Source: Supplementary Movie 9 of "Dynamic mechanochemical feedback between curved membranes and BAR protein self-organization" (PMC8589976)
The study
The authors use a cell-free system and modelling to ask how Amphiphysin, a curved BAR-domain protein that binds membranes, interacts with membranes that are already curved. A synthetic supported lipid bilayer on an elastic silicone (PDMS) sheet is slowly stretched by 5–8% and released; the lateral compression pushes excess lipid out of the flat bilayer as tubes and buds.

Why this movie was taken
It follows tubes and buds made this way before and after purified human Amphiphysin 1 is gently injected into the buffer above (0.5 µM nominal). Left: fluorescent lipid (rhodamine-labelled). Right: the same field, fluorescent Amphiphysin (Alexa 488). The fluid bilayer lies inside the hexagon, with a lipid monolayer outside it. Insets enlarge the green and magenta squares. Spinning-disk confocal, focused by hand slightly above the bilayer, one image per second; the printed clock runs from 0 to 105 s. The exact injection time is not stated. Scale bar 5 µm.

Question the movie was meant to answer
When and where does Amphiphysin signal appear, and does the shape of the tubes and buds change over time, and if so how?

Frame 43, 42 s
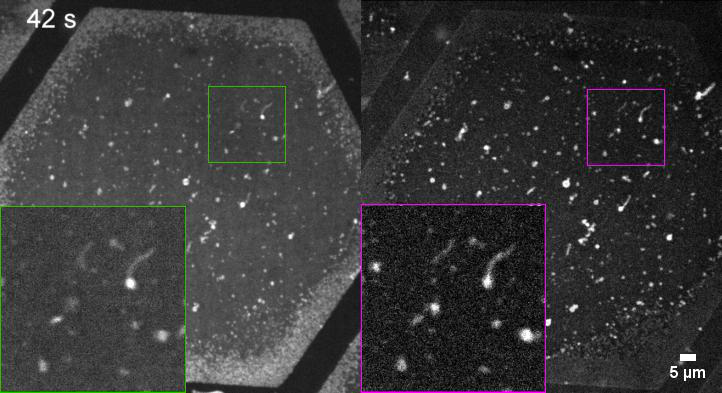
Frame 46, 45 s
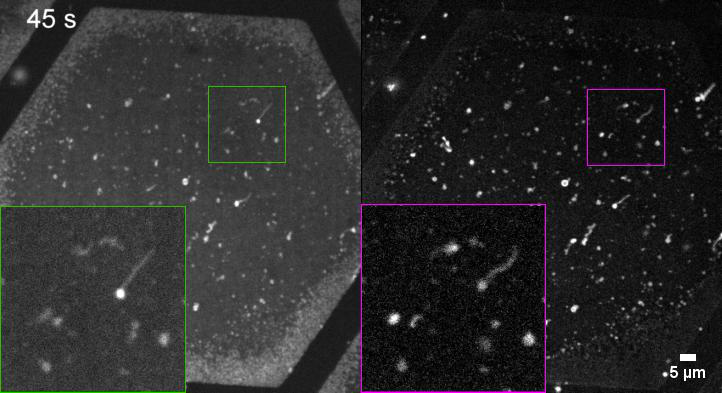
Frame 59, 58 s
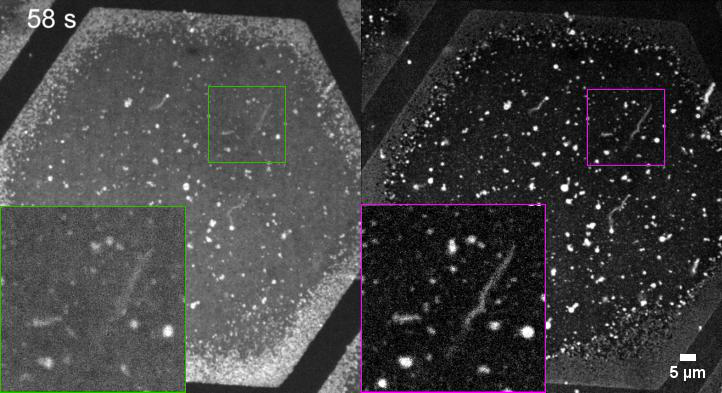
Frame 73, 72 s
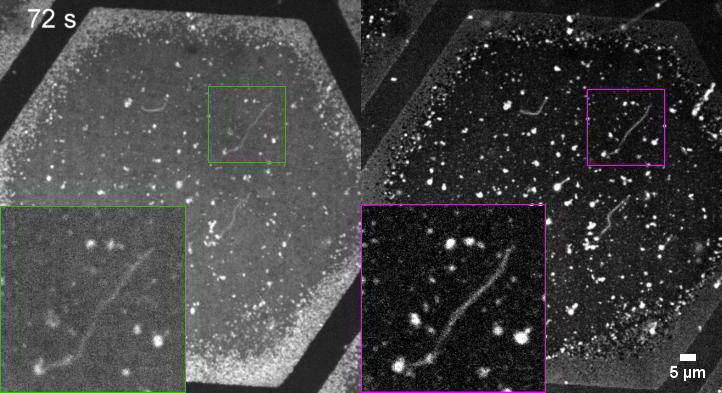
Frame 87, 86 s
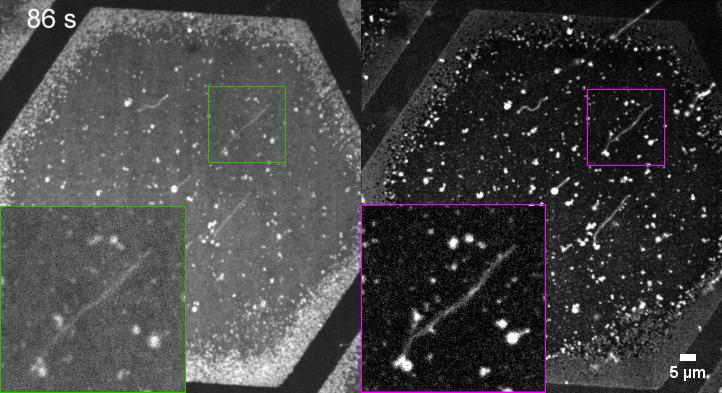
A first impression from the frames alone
A pre-existing coated tube compacts while the neighbouring round bud becomes a tube. Seen: a thin, flexible structure of a few micrometres is visible here in lipid at several times before injection, and carries Amphiphysin as a hook or rod at 22-51 s. From about 54 s it is a bright compact spot or very short rod in both channels, and it has not returned to its earlier length by 105 s. Over the same period the neighbouring bud lengthens from about 7 to 20 µm. Standing upright could explain a second or two; about 50 s of compactness makes a lasting change more plausible. Inference: coated structures do not all move toward tubes. They may compete for lipid or respond to local tension through the shared bilayer, with one tube retracting as another grows, or the tube may have coiled or folded.

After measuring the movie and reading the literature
Protein-coated membrane tube collapses beside a lengthening bud
After the curved protein Amphiphysin binds, one short membrane tube turns into a bright blob and stays that way to the end of the movie while a bud beside it grows a long thin stalk; the paper already describes such tube collapse, and nothing measured here shows that one structure takes lipid from the other.

The test that would settle this, a z-stack with bleaching and calibrated intensity, cannot be done on this movie. What follows is from one focal plane.

The first reader's observation is real. A thin, flexible membrane tube measures about 3.2 µm in lipid and 3.5 µm in Amphiphysin from 25 to 51 s. From 52 s to the end it is a bright stub or blob of roughly 1.6-2.6 µm. Meanwhile the bud beside it grows from about 3 µm at 30 s to about 16 µm at 60 s.

Two findings weaken it. Before any protein, the same structure already switched between rod and spot. And focus or display gain changed across the same seconds. Size is the better evidence: the late blob covers 0.86-0.96 µm² at half maximum, against 0.51-0.58 µm² for the early spot, while one static dot did not grow. It also wobbles as an irregular clump for 54 s. I conclude that the tube probably compacted. Pearling or folding is inferred; pearls are not resolved.

It is not alone. Of three pre-existing tubes followed in this movie, two become blobs and one is lost, probably by detaching. In Movies 14 and 15, three of three measured tubes compact after protein; one shortens from 7.6 to 3.6 µm and later re-extends as a thin, branched structure. Collapse may therefore be an intermediate stage, and 105 s may be too early to see re-extension here.

Competition for lipid is not supported. The bud began lengthening about 25 s before the tube compacted and did not speed up during compaction (0.32 µm/s before; 0.32 or 0.16 during, depending on the window). It did steepen to 0.74 µm/s after 54 s, partly confounded by contact with other objects. Tube lipid fell 12.3%, but the adjacent dot pair fell 12.2%, and their ratio did not change (1.55 to 1.53). A bud elsewhere grew a long stalk without an obvious tube beside it. A small exchange cannot be excluded.

The paper already describes the event. Tubes pearl, become tube-sphere complexes and "collapsed on themselves, likely due to the related loss of tension", before necks elongate into thin tubes; buds elongate from their necks; Fig. 1c shows both fates in one field. Relaxation of tubes to buds without protein is also reported, over minutes. Exchange between neighbours is not discussed in the passages I read, but this movie offers one coincident pair and its timing speaks against it.

Overall: real observation, ordinary explanation, already reported.

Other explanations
1. Upright tube, end of injection flow, or focus shift (about 13%). For: spot and rod alternate before injection; tiny-spot contrast changes as the tube compacts. Against: 54 s without return; the late object is larger than the early spot although tiny-spot contrast, a rough focus index, had nearly returned to early values (0.106-0.108 against 0.119-0.136).
2. Competition for lipid (about 4%). For: timing overlaps; tube signal falls 12% and the bud's slope is steeper after 54 s. Against: bud growth starts about 25 s earlier and does not speed up during compaction (0.32, then 0.32 or 0.16 µm/s depending on window); the adjacent dot pair falls by the same 12%, ratio unchanged. A bud in the same field grows a long stalk with no obvious tube within a few µm, and another tube compacts where the nearest stalked bud is about 10 µm away. A small exchange is not excluded.
3. Relaxation without protein (about 5%). For: the paper reports it, Movie 3 shows it. Against: it takes minutes and gives round buds; this took about 5 s.

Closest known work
PMC8589976 (source, opened): same collapse of Amphiphysin-coated tubes and same bud elongation. Left as new: only one more example, at 0.5 µM, and the coincidence of the two fates a few µm apart.
PMC13217610 (opened at passages): tubes from supported lipid membranes regulated by tension and lipid exchange with the connected bilayer; no BAR protein, no shrink-one-grow-one pair in the passages read.
PMC4455092 (not opened, abstract opening only): simulations of tension altering N-BAR assembly; no tube collapse mentioned there.
PMC4956757 (not opened, abstract opening only): I-BAR coated semi-flexible tubes inside vesicles; different protein and geometry.

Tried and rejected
A whole-field count of elongated objects was too noisy because display scaling moves the threshold; in the Movie 14 and Movie 3 panels it often found almost nothing although tubes are visible, so it was dropped. Thresholded lipid integrals depend on contrast and were replaced by a fixed aperture. Lipid/bilayer integrals in Movies 14 and 15 vary too much with focus to test conservation there. Amphiphysin values before 22 s are noise or, at 20-21 s, saturated white frames, and were ignored. My earlier wording that tubes in Movies 14 and 15 collapse "with no growing stalk nearby" came from sparse frames and is withdrawn as a count.

